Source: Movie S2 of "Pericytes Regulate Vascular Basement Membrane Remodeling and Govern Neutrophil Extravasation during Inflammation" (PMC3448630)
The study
Neutrophils (PMNs) leaving the blood must cross the endothelium, then the pericyte sheath and basement membrane of small veins. The authors use inflamed mouse tissue and cultured mouse cells to ask how pericytes and neutrophils affect each other.

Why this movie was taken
It shows living pericytes before and after neutrophils are added. Primary pericytes from mouse retina (Immorto mice), pre-treated with TNF-α, were seeded on fibronectin-coated glass for 4 h to spread. They were filmed for 1 h alone; then mouse neutrophils, treated with PMA (an activator of neutrophil integrins) and washed, were added and filming continued for 2 h. A companion movie uses neutrophils treated only with DMSO, the solvent control. Single panel, phase contrast, 20x objective, 37°C; no fluorescent markers. The cells present at the start are the pericytes. 36 frames; no clock or scale bar is visible, and the frame interval is not stated.

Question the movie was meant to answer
Do the shape and movement of pericytes differ before and after PMA-treated neutrophils are added, and if so, how?

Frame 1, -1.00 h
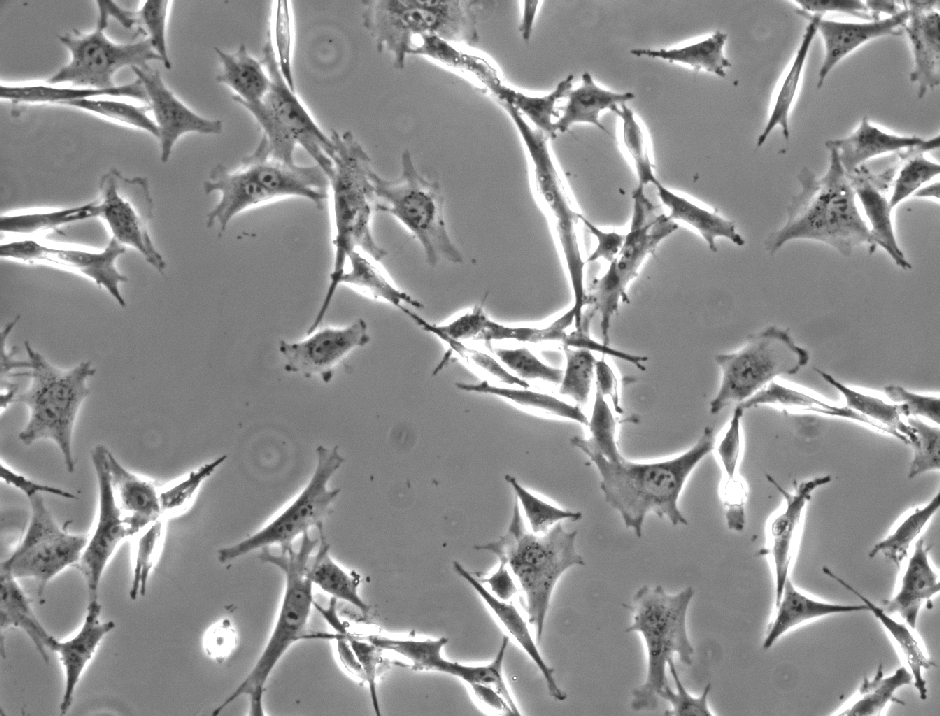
Pericytes normally wrap small veins outside the endothelium, sharing its basement membrane and pulling on it through actomyosin and integrin adhesions. From other work, their tone depends largely on RhoA/ROCK-driven myosin activity, and TNF-α raises adhesion molecules such as ICAM-1 that neutrophil β2 integrins can bind. Here the retinal pericytes are TNF-α-primed and grip fibronectin on glass, without endothelium, flow or a vessel to encircle. The first hour records their own behaviour. Adding PMA-activated neutrophils then asks whether these cells, by contact or by what they release, alter pericyte contraction, spreading or movement.

At this point the pericytes are alone, attached and polarised. Many are narrow spindles or triangles whose inward-curved edges run between pointed attachment sites, as expected when a contractile cortex pulls against a few anchored ends. Bright phase halos suggest that these cells are thick; others lie flatter, with visible nuclei and thin, spiky margins that could be protruding or retracting. Many pericytes touch or overlap in chains, leaving cell-free gaps. An isolated, rounded, bright cell is probably poorly attached, dividing or dying. Tension and motility remain inferences from shape until later frames show which edges move.

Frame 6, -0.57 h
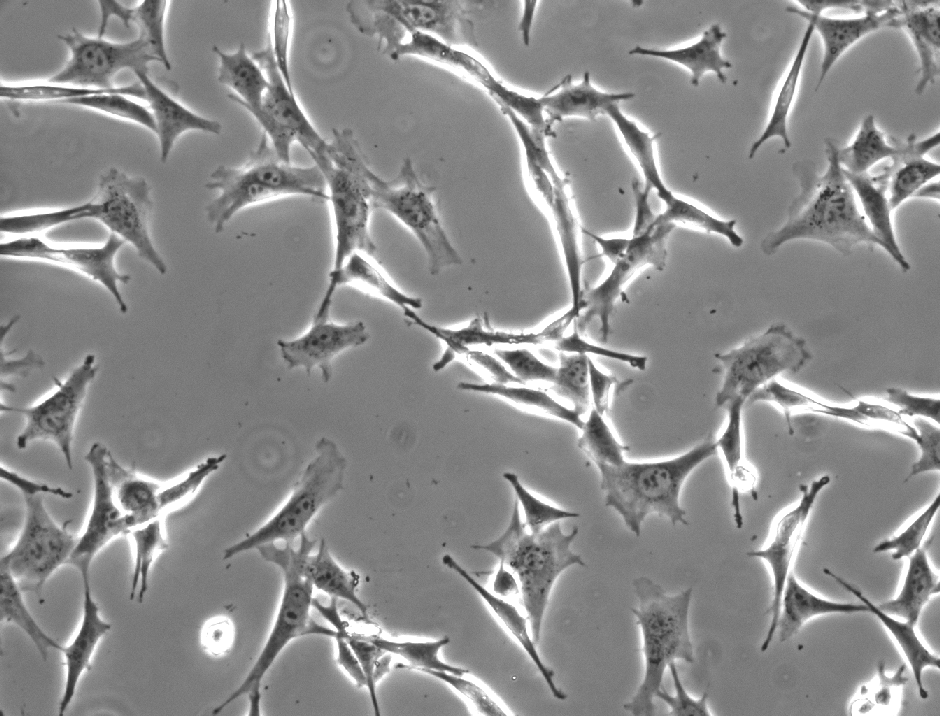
The unstimulated baseline is already dynamic: TNF-α-primed pericytes remodel their edges locally while most cell bodies and chain contacts stay in place. Several extend thin, flat lamellae, including the broad cell near the lower edge and the lower-left spindle, whose blunt end widens. Actin polymerisation at new fibronectin adhesions probably drives this. Others pull in: the star-shaped cell at the left margin narrows to a few anchored points, as expected if myosin tension outlasts weaker adhesions. The thick rim of the large cell beside the right-hand chain thins and flattens, suggesting a ruffle settling onto the substrate.

Extension and retraction therefore coexist among neighbours, without a shared shift in shape. Near the lower-right corner, a pericyte rounds up into a bright, lumpy mass by about −0.8 h, through detachment, death or division. The isolated round cell neither spreads nor divides, which favours poor attachment or death. Such changes cannot be credited to neutrophils, which are still absent.

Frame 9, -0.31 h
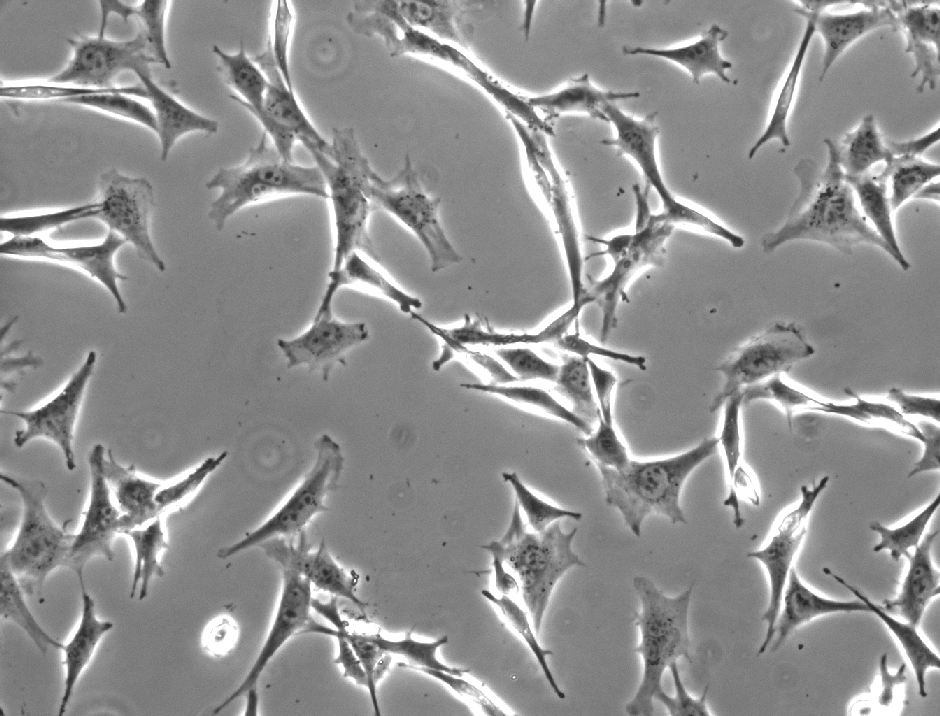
The pericytes keep cycling between protrusion and retraction without neutrophils, and several retractions are abrupt. The spindle at lower centre holds its long upper process until about −0.40 h, then withdraws it within one frame while its opposite end stays anchored. That is what adhesion release under stored myosin tension would produce. A pericyte at the left margin likewise loses its slender, spiky process.

Lamellae differ in lifetime. The blunt front of the lower-left spindle narrows again, and the large cell beside the right-hand chain rebuilds a thick, folded rim from about −0.49 h, probably actin protrusion that fails to adhere and folds back. The broad cell near the lower edge instead keeps its new lamella, so some sheets can anchor without any neutrophil present.

The rounded body below the right-hand chain becomes pointed, and finger-like processes persist on the lower-right rounded mass, so neither is clearly dead. Most chains hold position, so isolated retractions belong to the baseline.

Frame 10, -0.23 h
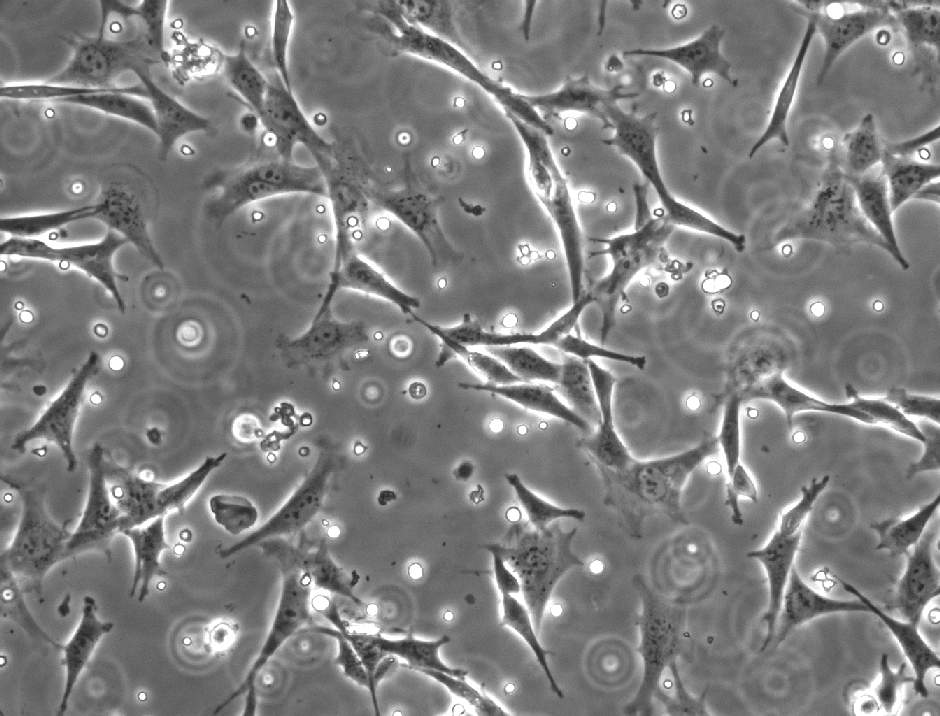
The neutrophils have now arrived, so the pericyte-only baseline ends between these two frames, earlier than the label's zero implies. Small, round cells are scattered over the pericytes and the bare fibronectin between them. Most are bright and compact, so they have probably settled without spreading; a few are already phase-dark, so some may have been damaged during PMA treatment and washing. Those surrounded by broad rings are still above the focal plane. Several sit in clumps. Integrin-mediated adhesion between neutrophils could cause this, but the DMSO-treated neutrophils of the companion movie arrive in clumps too, so clumping does not show PMA activation.

The pericytes show no collective response yet. The chains, the spiky processes of the central cell and the knob-ended arm beside it keep their layout. A small spindle near the lower left draws in its upper tip, but baseline cells did the same. Halos weaken and broad lamellae look fainter, as they also do when DMSO-treated cells are added, so this optical change is not evidence of relaxation. Some neutrophils overlie or touch pericytes, but firm adhesion is not established.

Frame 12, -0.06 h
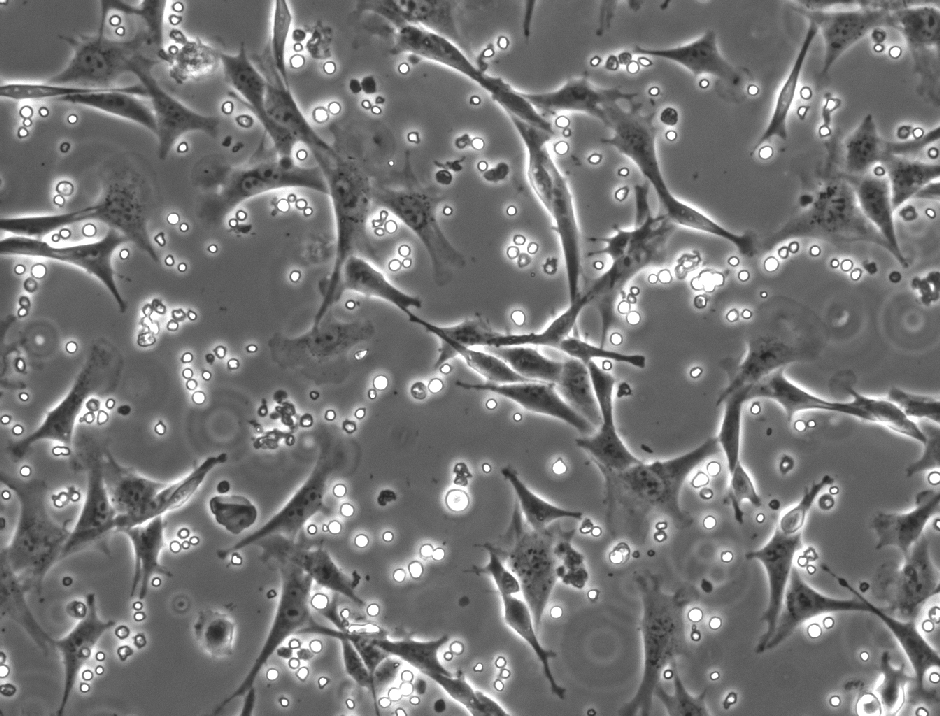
Several pericytes are now pushing out broad, flat lamellae as neutrophils keep settling, the first hint of a shared change. The large cell above the right-hand chain shows it best: its folded rim opens into a wide sheet from about −0.14 h. The left-hand spindle's pointed upper end opens into a thin fan, mostly after −0.14 h, and the spiky-edged pericyte left of centre fills in as a smoother sheet. Probably Rac-driven actin assembly is outpacing myosin-driven retraction at these ends. The central chains stay narrow and anchored, so this is not general relaxation. Lamellae also formed before neutrophils arrived, and the added fluid could itself stimulate cells, so causation remains open.

The isolated round cell at lower left, which had stayed bright and compact throughout the baseline, darkens and gains a thin fringe as it attaches and spreads, so it is alive. Round pericytes in the DMSO companion also flatten when neutrophils are added, so this need not be a response to PMA-treated cells. More neutrophils reach the focal plane, mostly still round. Some lie beside pericytes, but the fans do not obviously start at those contacts, leaving soluble signals possible.

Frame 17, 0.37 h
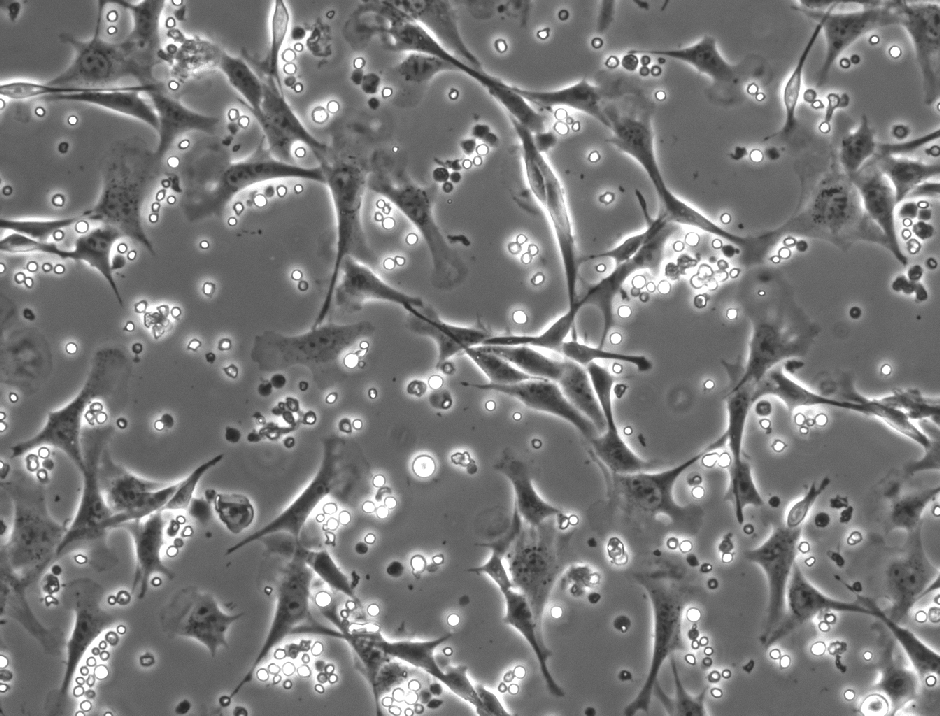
Pericyte protrusion becomes widespread and speeds up. From 0.03 to 0.37 h the pericytes newly cover about 20% of their area per quarter hour, against about 12% before neutrophils arrived; the DMSO companion shows no such rise. The left-hand spindle keeps its fan and pushes it farther out, the small lower-left pericyte broadens at its upper end, and the lower-left spindle opens a lamella at its upper tip. The isolated pericyte near the upper right replaces its spikes with a rounded fan. Below the central chain, two facing pericytes push thin, ruffled sheets into the gap between them. Actin assembly with enough adhesion to hold the new edge, perhaps helped by lower myosin tension, would explain this. The spiky central cell instead loses most of its fingers and slims, and the central chains stay narrow, so responses differ between cells.

The round lower-left cell flattens by about 0.11 h, then forms a broad sheet opposite pointed trailing spikes, so it is polarising.

Neutrophils increasingly gather in the concave bays beside pericytes, by adhesion, crawling or drift. More turn phase-dark, probably from flattening or loss of membrane integrity. Several fans lie away from these clusters, so contact is not clearly the trigger.

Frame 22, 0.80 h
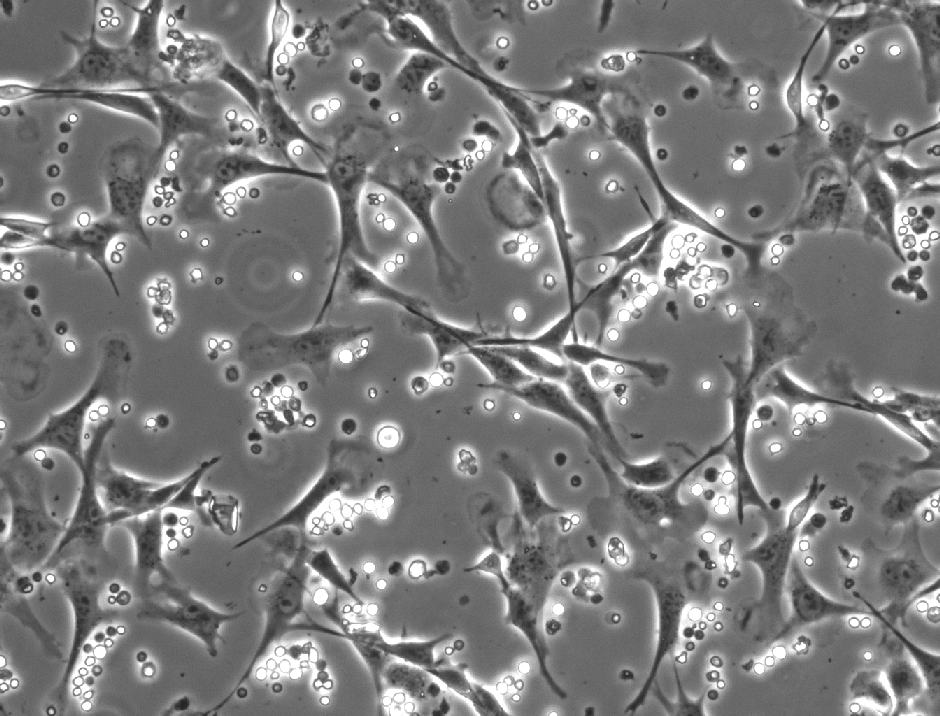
Pericyte edges stay highly active, newly covering about 23% of pericyte area per quarter hour, and the response reaches the central chain, which had stayed narrow. Its knob-ended arm opens from about 0.46 h into a fan still present at 0.80 h. Beside the long spindle, a very thin sheet carries a ruffle that grows from about 0.37 h and closes into a dark ring by 0.80 h. The ring looks like a circular dorsal ruffle, an actin wave on the upper membrane; in other cells such rings close into macropinosomes (PMC5481797). A granular body starts to appear where the sheet meets the spindle, so the sheet probably belongs to a second pericyte that lay along it. Rac/Arp2/3-driven assembly would explain both fan and ruffle, but neither protein is reported here.

Cell bodies move too. The pericyte at the chain's lower end slides onto or against its neighbour by about 0.71 h, shortening into a blunt block, so contraction persists. The formerly round lower-left cell elongates and meets nearby pericytes. The left-hand spindle's fan narrows to a blunt tip, whereas the sheets below the chain and near the upper right remain.

Neutrophils still collect in pericyte bays, and one such group packs into a dense, bright mass. The chain's new fan has few neutrophils around it, leaving soluble signals plausible.

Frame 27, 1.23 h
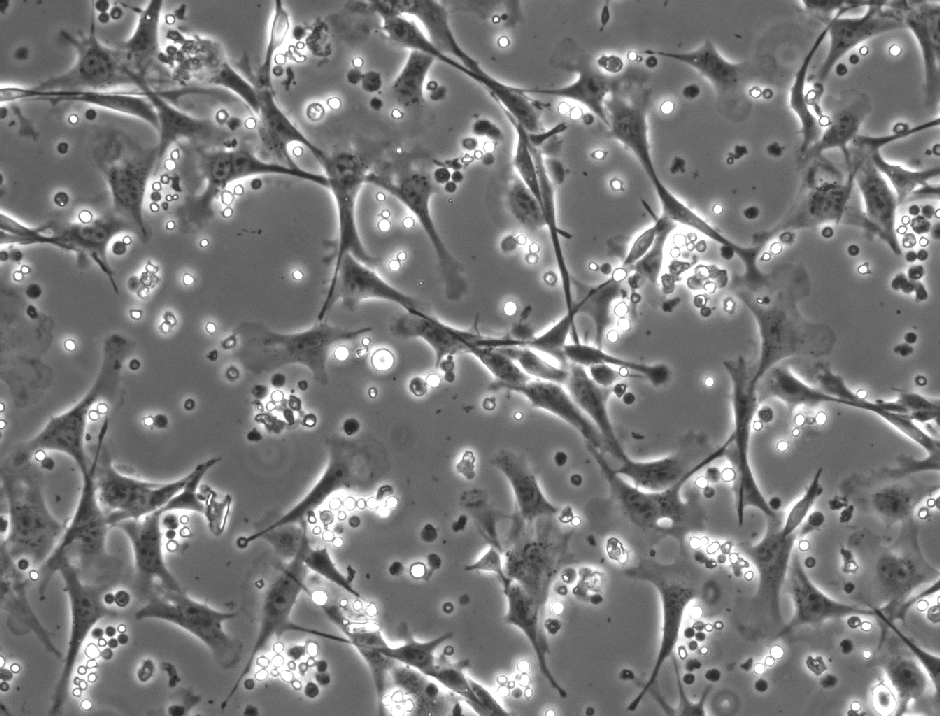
The pericytes' edge activity falls back to about its baseline rate, with roughly 12% of their area newly covered per quarter hour, while many of the sheets already formed stay in place. In the chain, the knob-ended arm's fan shrinks from about 0.97 h and condenses into a compact dark knob by 1.23 h, probably as adhesion weakens under continuing myosin tension. Beside the long spindle, the ring-shaped ruffle contracts and closes by about 1.06 h. In other cells this is how circular dorsal ruffles end, and closure does not require contractility (PMC5481797). Meanwhile a granular body, probably the nuclear region of a second pericyte, moves out from the spindle, and a faint flat margin still surrounds it. This is a cell spreading off its neighbour more than a sheet retracting.

Spreading also continues elsewhere. The pericyte above the right-hand chain pushes its sheet out into lobes, the formerly round lower-left cell rounds out its leading end into a lamella, and the sheets below the central chain and near the upper right persist. Most cell bodies hold position.

Neutrophils stay mostly round, and more are phase-dark. Large clusters persist in the pericyte bays, while one small column on bare fibronectin repacks into a clump with a few loose cells, so some contacts are weak.

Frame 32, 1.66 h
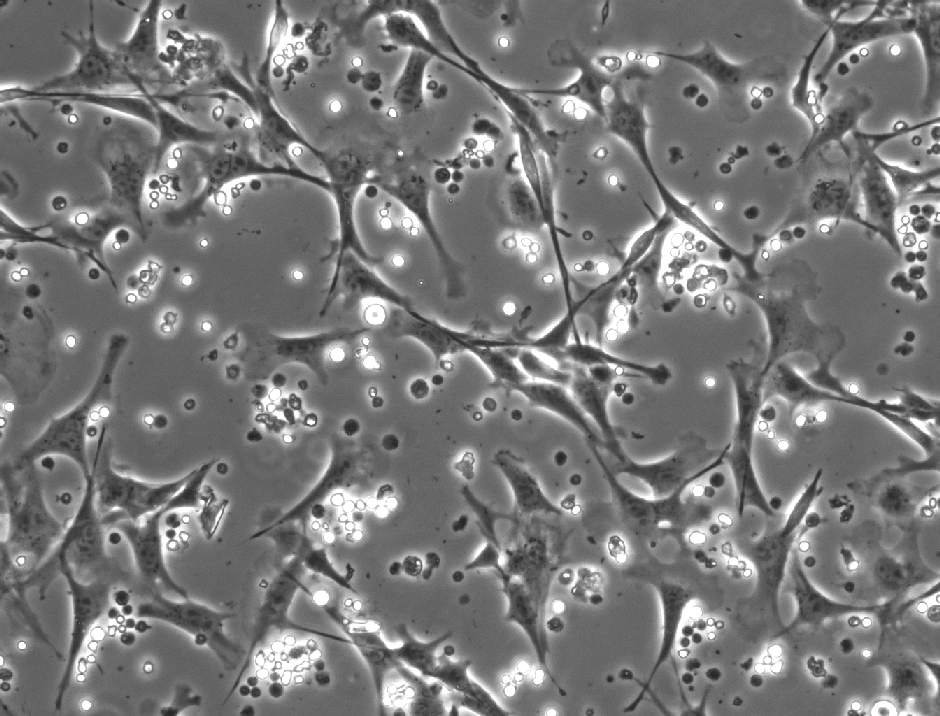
The pericytes hold a mixed state: they neither all extend nor all collapse, and most cell bodies stay anchored. Above the right-hand chain, the pericyte's sheet pushes down toward its neighbour with a scalloped front, and a ruffled lamella widens on the cell below the central chain, so actin-driven protrusion is still active. The sheets below the chain and the fan of the isolated upper-right pericyte persist. Other ends tighten. The left-hand spindle's fan is now a slim column, the knob-ended arm stays condensed, and in the lower-centre group a rounded lamella narrows to a pointed arm by 1.57 h. Retraction as adhesions weaken is the simplest reading.

A large, bright round cell, about twice a neutrophil's width, reaches the central chain by 1.31 h and stays beside it, still unspread.

More neutrophils are deteriorating. One bright cell near the lower centre becomes larger and grey by about 1.49 h, then dark, yet stays round without a spreading fringe, and another within a pericyte-side cluster darkens over the same time. That favours membrane permeabilisation over flattening; in other work, PMA kills neutrophils through NET formation (PMC5423591), but no DNA marker tests this. Contents released this way could also affect pericytes late in the movie.

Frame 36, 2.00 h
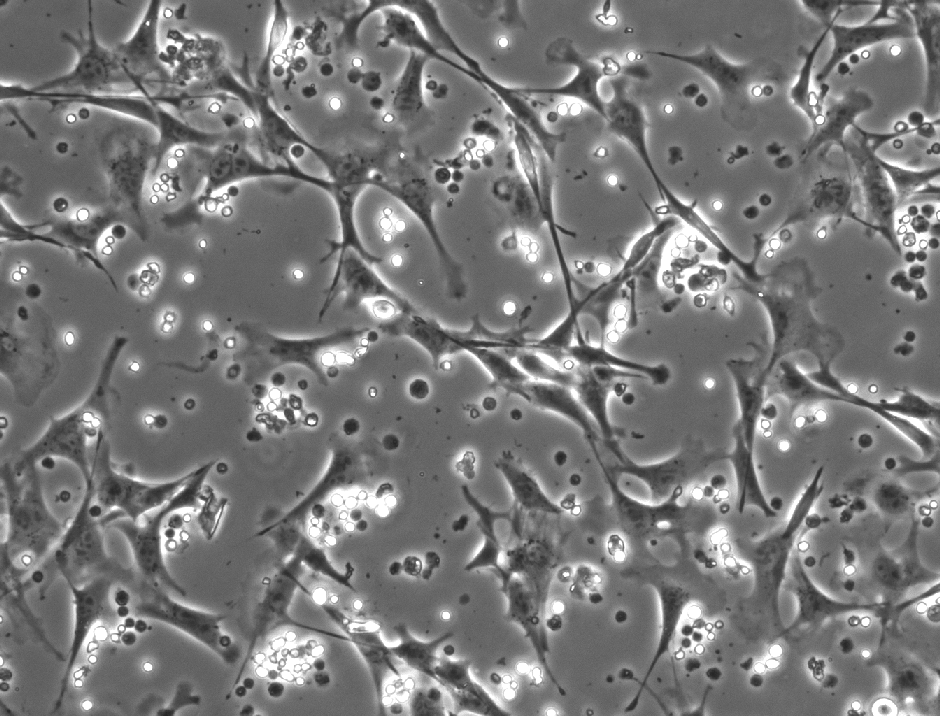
The pericytes become quieter: they newly cover only about 8% of their area per quarter hour, well below the first hour after neutrophil arrival. Individual edges still cycle while bodies and chains stay anchored. The pointed right-hand arm of the cell below the central chain draws in and its ruffle fades, whereas new spikes appear along the chain's upper side, a cell near the upper right spreads a thin lamella, and the cell beside the long spindle raises another ring-shaped ruffle. Rac-driven assembly and myosin-driven retraction probably still coexist, with no collective relaxation or collapse.

The large round cell beside the central chain becomes almond-shaped, mostly after 1.83 h, as it attaches and spreads. Its size suggests a pericyte more than a neutrophil, but it appeared with the added suspension, so a larger leukocyte is also possible.

Many neutrophils remain round and dark without fringes, supporting permeabilisation; dark cells are several-fold more numerous than at arrival. A thin, curved strand appears by 1.83 h beside dark debris; chromatin, a membrane tether or a drifting fibre are all possible.

Broad sheets remain on several pericytes, including those above the right-hand chain, below the central chain and near the upper right, so spreading was uneven but largely maintained there, while the left-hand spindle and knob-ended arm lost theirs.

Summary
Pericyte shape reflects a balance between actin-driven protrusion, adhesion and myosin tension. From −1.00 to −0.31 h, the TNF-α-primed pericytes, alone on fibronectin, were taut spindles and spiky stars. Their lamellae were mostly small, some short-lived and some lasting, and processes were sometimes lost abruptly, while chains and most cell bodies stayed anchored.

Neutrophils appeared between −0.31 and −0.23 h, before the nominal zero. From about −0.14 h, and clearly by 0.37 h, many pericytes had thin, smooth fans and fewer spikes. Edge activity rose, then subsided: newly covered area per quarter hour went from about 12% of pericyte area in the baseline to 20–23% between 0.03 and 0.80 h, then to about 8% after 1.66 h. Rac-driven assembly, weaker RhoA/ROCK tension or both could explain it, but neither was measured.

By 2.00 h several pericytes kept broad sheets, including those above the right-hand chain, below the central chain and near the upper right, whereas the left-hand spindle and the knob-ended arm lost their fans. Neutrophils stayed mostly round, in persistent clusters or as single cells, and dark ones became several-fold more numerous.

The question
Yes, with limits. After PMA-treated neutrophils arrive, narrow or spiky margins give way on many cells to broader, thinner lamellae and ruffles, while some cells slim. Movement changes as faster edge remodelling for most of the first hour, then slowing; most bodies are displaced little.

The DMSO companion separates these partly. There too, halos weaken, some spiky cells smooth and round cells spread after addition, so those changes are not specific to PMA. Its edge activity does not rise: about 17% falls to 12% and then 5%. Extra protrusion therefore accompanies PMA-treated neutrophils, but this is one field per treatment, with different baselines, and neutrophils hide some edges. A review reports that neutrophil contact relaxes pericytes through lower RhoA/ROCK signalling, making them elongated, narrower and more motile (PMC6530229). The movie is compatible with that, and narrowness alone need not mean tension, but many fans form away from neutrophil clusters and tension was not measured. A medium-only control and replicates are needed.

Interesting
1. Many neutrophils turn dark while staying round, without spreading fringes. The companion gains fewer dark cells despite carrying many more neutrophils. This could mean membrane permeabilisation, possibly through PMA-induced NET formation, releasing proteases or DNA onto pericytes. Moderately confident of damage, unsure of the route. Test with a membrane-impermeant DNA dye, citrullinated histone staining and DNase or elastase inhibition.

2. Neutrophil clusters persist in concave pericyte bays, and DMSO-treated neutrophils fill such bays even more. PMA activation is therefore not required; pericyte ICAM-1 might hold them, or the bays might trap drifting cells. Low confidence in specific adhesion. Test by blocking ICAM-1 or β2 integrin, adding inert beads and applying gentle flow.

3. A pericyte beside the long spindle forms a ring-shaped ruffle that grows from about 0.37 h and closes by about 1.06 h, as its granular body moves off its neighbour; another ring appears near the end. Circular dorsal ruffles elsewhere are actin waves that close into macropinosomes (PMC5481797). Fairly confident of the ring; uptake and trigger are guesses. Test with an actin reporter, labelled dextran and neutrophil-conditioned medium.

